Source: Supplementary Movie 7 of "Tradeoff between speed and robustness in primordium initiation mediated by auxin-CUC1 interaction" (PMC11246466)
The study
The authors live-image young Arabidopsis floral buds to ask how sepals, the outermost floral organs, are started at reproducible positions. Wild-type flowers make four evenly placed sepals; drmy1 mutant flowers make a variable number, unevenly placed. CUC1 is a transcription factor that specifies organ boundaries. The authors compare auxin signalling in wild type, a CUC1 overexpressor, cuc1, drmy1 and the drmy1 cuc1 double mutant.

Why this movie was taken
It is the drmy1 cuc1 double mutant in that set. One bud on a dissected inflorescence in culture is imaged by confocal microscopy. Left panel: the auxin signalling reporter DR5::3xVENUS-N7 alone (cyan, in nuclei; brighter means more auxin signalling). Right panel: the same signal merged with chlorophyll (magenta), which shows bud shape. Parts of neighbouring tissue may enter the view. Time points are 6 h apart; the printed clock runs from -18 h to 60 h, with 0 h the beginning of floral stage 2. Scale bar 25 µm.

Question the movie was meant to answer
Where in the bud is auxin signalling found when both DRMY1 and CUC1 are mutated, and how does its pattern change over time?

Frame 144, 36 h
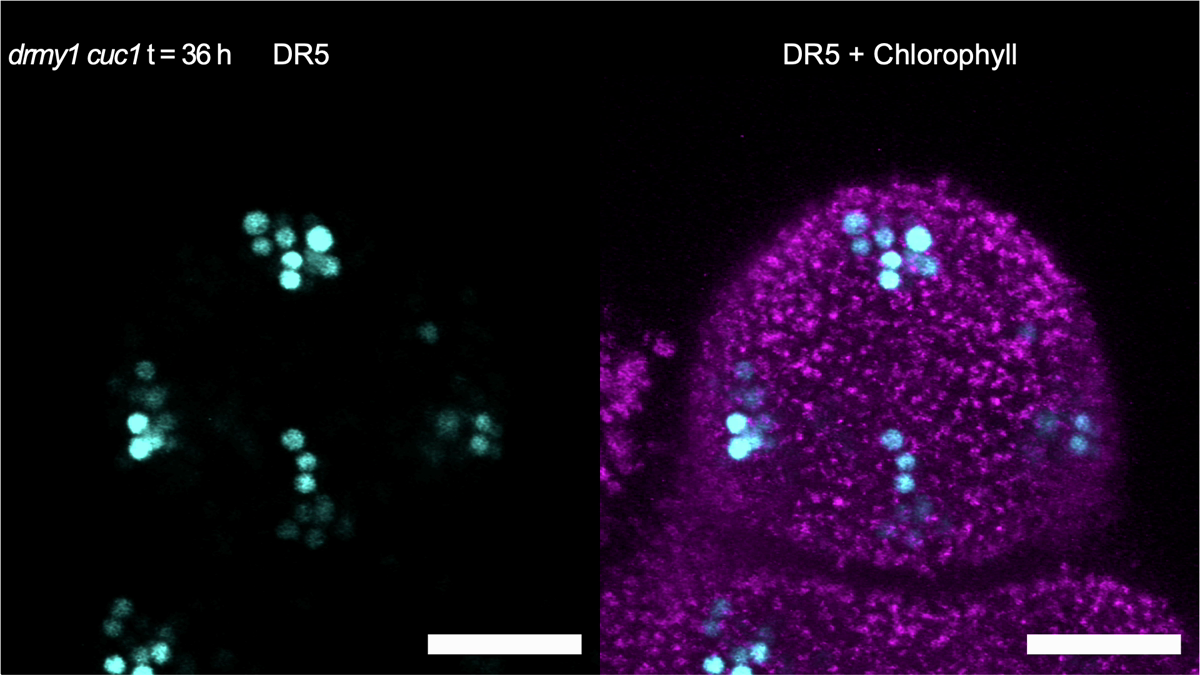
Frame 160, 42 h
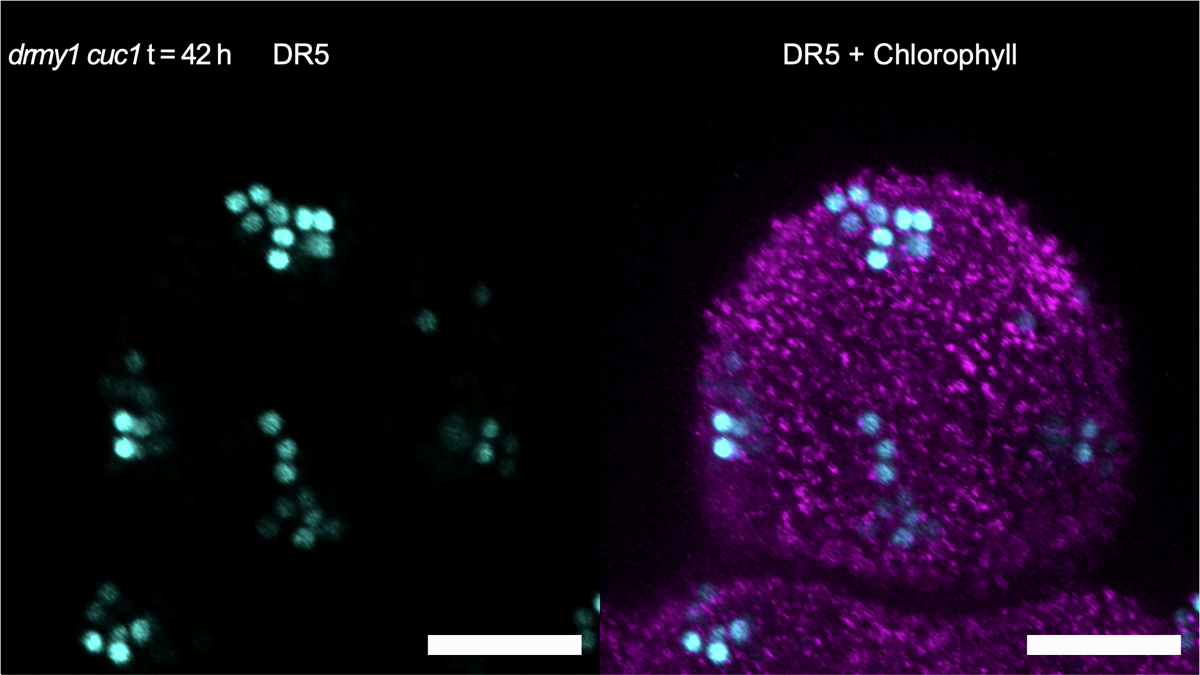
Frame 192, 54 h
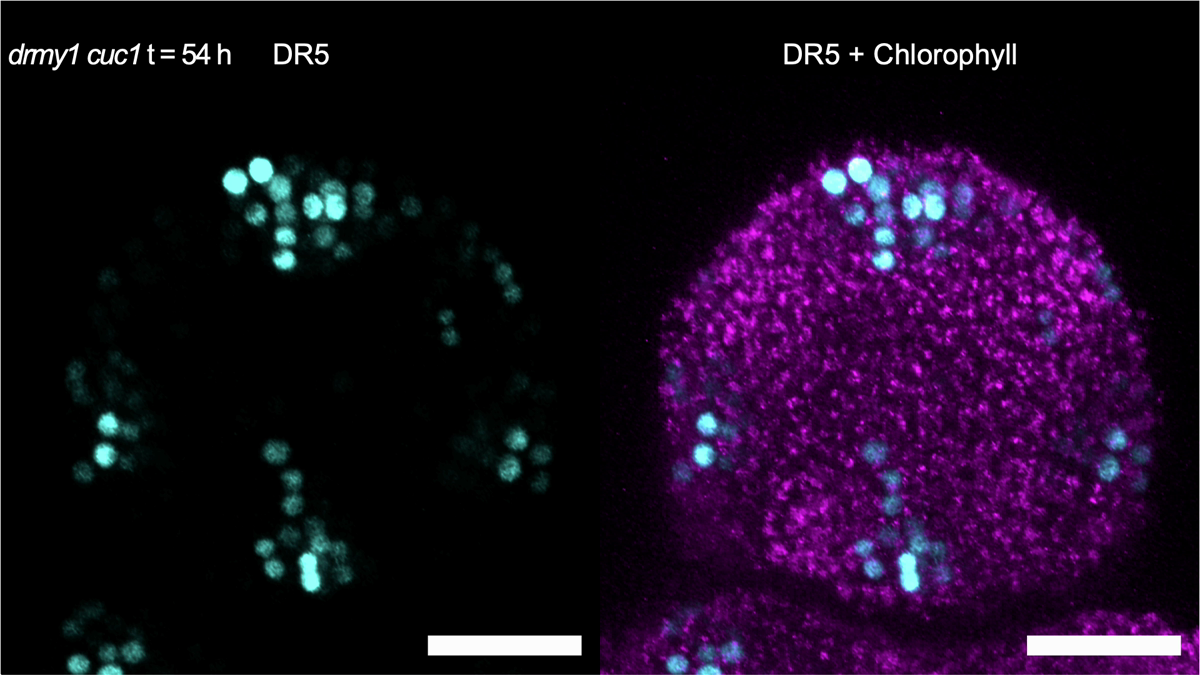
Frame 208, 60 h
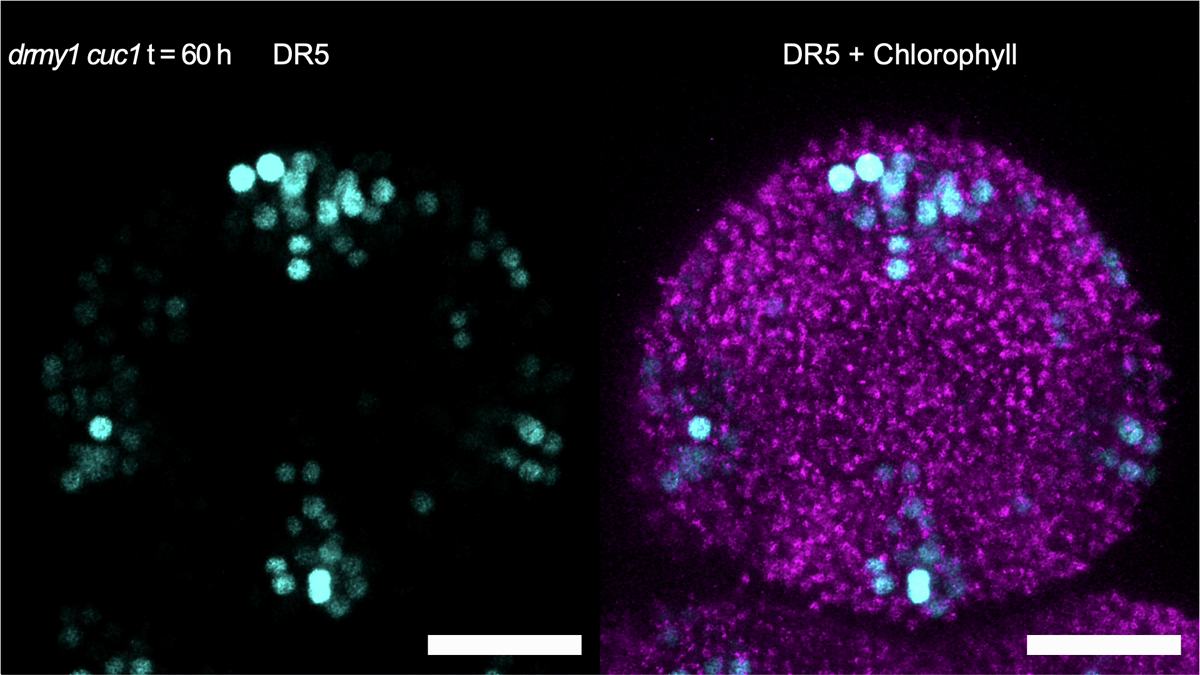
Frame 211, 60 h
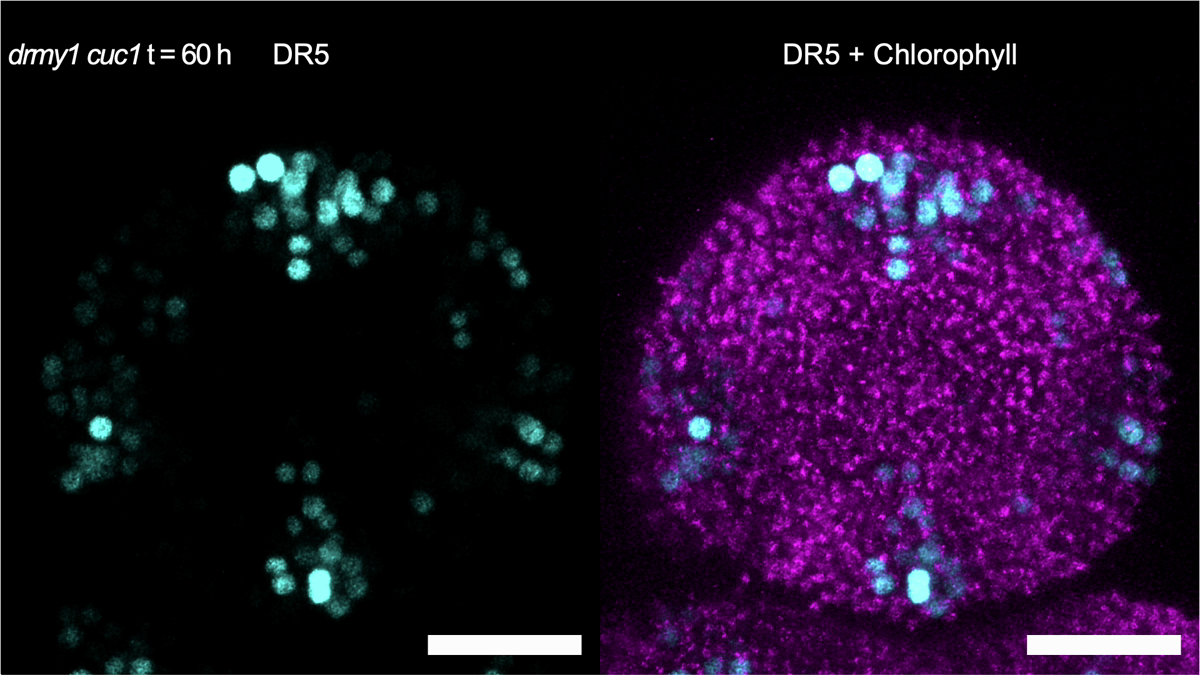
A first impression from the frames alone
The probable founder cells of the outer site end up as an inward stalk while later-recruited marginal cells become the peak. Seen: the first strong outer nucleus appears to be replaced by two stacked nuclei at 36 h. A stacked pair persists at the inner end of the group to 60 h, whereas nuclei nearer the margin, moderate at 36 to 42 h, become brightest by 54 to 60 h. Inference: the response maximum is passed between cells and moves outward relative to its apparent founders, so the maximum is not a fixed clone. The inner site shifts toward the margin too, as its central row fades and cells near the crease light up. An outward shift at both sites could reflect the meristem-organ border moving outward as the bud widens.

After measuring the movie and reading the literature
Auxin peak passes outward between sepal cells
In a flower bud lacking both DRMY1 and CUC1, and in one lacking CUC1 alone, the first cell with strong auxin response at the outer sepal site was left on the inner side while separate cells nearer the bud edge later became the brightest; in one wild-type bud the peak instead stayed with one cell family.

A sepal starts where auxin response rises in a few cells at the edge of the floral bud. Does the peak stay with the cells that started it? In this drmy1 cuc1 bud it appears not to, but the rule does not extend to the wild-type bud.

At the outer site one nucleus lights first (18 h). It enlarges through 24 and 30 h and is replaced at 36 h by two smaller stacked nuclei with similar summed signal, as a division would give. That pair keeps the inner end of the group to 60 h and dims (153 to 115). A second cell, already separate and faint at 24 h, is brightest at 36 h and then divides. A third, faint at the outer left at 24-30 h, becomes a pair by 42 h and leads at 54-60 h (57 to 309). The first nucleus was undivided when the other two were visible, so they are unlikely to be its daughters; an ancestor before 18 h remains possible, and some links were read by eye.

The peak ends 14.6 um outward of the first clone. Relative to the margin, the first clone goes from about 9 to 22 um away while the peak varies between 5 and 15 um. Response near the rim with early responders left behind fits this as well as a moving border; no boundary marker exists here. At the inner site the central row fades and a pair by the crease ignites at 54 h.

Controls divide. cuc1 repeats the three-step sequence, the last clone outermost: 2 of 4 outer sites followed. 5mCUC1 shows one early hand-off, after which the same clones lead. Wild type speaks against a general relay: the clone leading at 24 h is still the peak at 60 h. drmy1 is too crowded. A link to CUC1 is possible, but with one bud each it is only a lead.

Tilt affects projected distances but would not raise one pair five-fold beside a flat neighbour. The cell cycle changes which single nucleus is brightest. Probable sister nuclei in cuc1 became very unequal (186 and 19), so stochastic response is a serious rival. Display is clipped.

The source paper prints this bud but plots angle only; Supplementary Figs 2 and 5 follow sites, not cells. That auxin maxima outrun cells outward is known in the shoot apical meristem (PMC7205470). What is left is a sepal-site example in two buds. Membrane-marked 3D tracking in several buds per genotype, with a boundary reporter, would decide.

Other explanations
(1) Marginal bright cells descend from the first cell: about 12%. Against: A is one nucleus at 24-30 h when B and C are already distinct. For: links 18 to 24 h and C at 30 to 36 h failed automatically, and an ancestor before 18 h is not excluded. My earlier argument that sisters are always alike is withdrawn: in cuc1 the two C nuclei (19, 17 at 42 h, probably sisters) became 88 and 44, then 186 and 19, so a bright/dim difference does not rule out common descent.
(2) Tilt, depth or projection as whole cause: about 8%. Against: a neighbour of clone C stays 34, 36, 40 at 48-60 h while C rises. For: the bud view opens with time, so the micrometre values are affected.
(3) Cell cycle or reporter lag: about 10% as main cause, surely contributes (B area 655 before, 384+354 after). Against: summed clone signal falls in A and rises in C.
(4) Stochastic DR5 differences between neighbours decide which is brightest: about 15%; the wild-type bud without a relay and the unequal cuc1 sisters fit this. Against: the same outward order in two buds.
(5) Moving border: compatible, untested.

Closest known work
Nearest: PMC7205470 (opened; eLife 2020): in the shoot apical meristem auxin maxima are not attached to specific cells and travel as centrifugal waves faster than cell motion. Same: outward maximum relative to followed nuclei. Differs: inflorescence meristem, DII-based auxin, 21 meristems. Left as new: a within-site hand-off between followed DR5 nuclei at a sepal site, in 2 buds.
PMC3264561 (opened): DR5 in floral meristems becomes mostly confined to L1 cells at tips of growing sepals. Same end state possible; no cell following in the passages read.
PMC12092670 (opened): variable DR5 patches dissipate into four robust maxima; cell-to-cell variability. Supports the stochastic rival; no radial hand-off in passages read.
PMC4071828 (opened): order of sepal founder-cell specification with DRNL and DR5; no within-site transfer in passages read.
PMC4969039 (abstract only): PIN1 convergence in kan1 kan2 leaf outgrowths; background.

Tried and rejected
Core brightness as ranking: clipped at 255, red channel adds no range. Automatic links failed at 18-24 h and for clone C at 30-36 h (about 30 px) and were replaced by gain-4 reading of relative positions. In cuc1 two links were also too long for the tracker: C's second nucleus at 36-42 h (33 px) and one daughter each at 48 and 60 h. Full bud outline failed because neighbouring tissue joins the mask; upper margin only. Clone B sum at 54 h not used (overlap). In a check the early clone C values (15, 47) belong to another cell and the cuc1 founder position at 54 h was a hand estimate; neither is used. Claims withdrawn after checking: that wild type repeats the relay in part (a check shows the peak clone persisting), and that sisters are always equally bright.

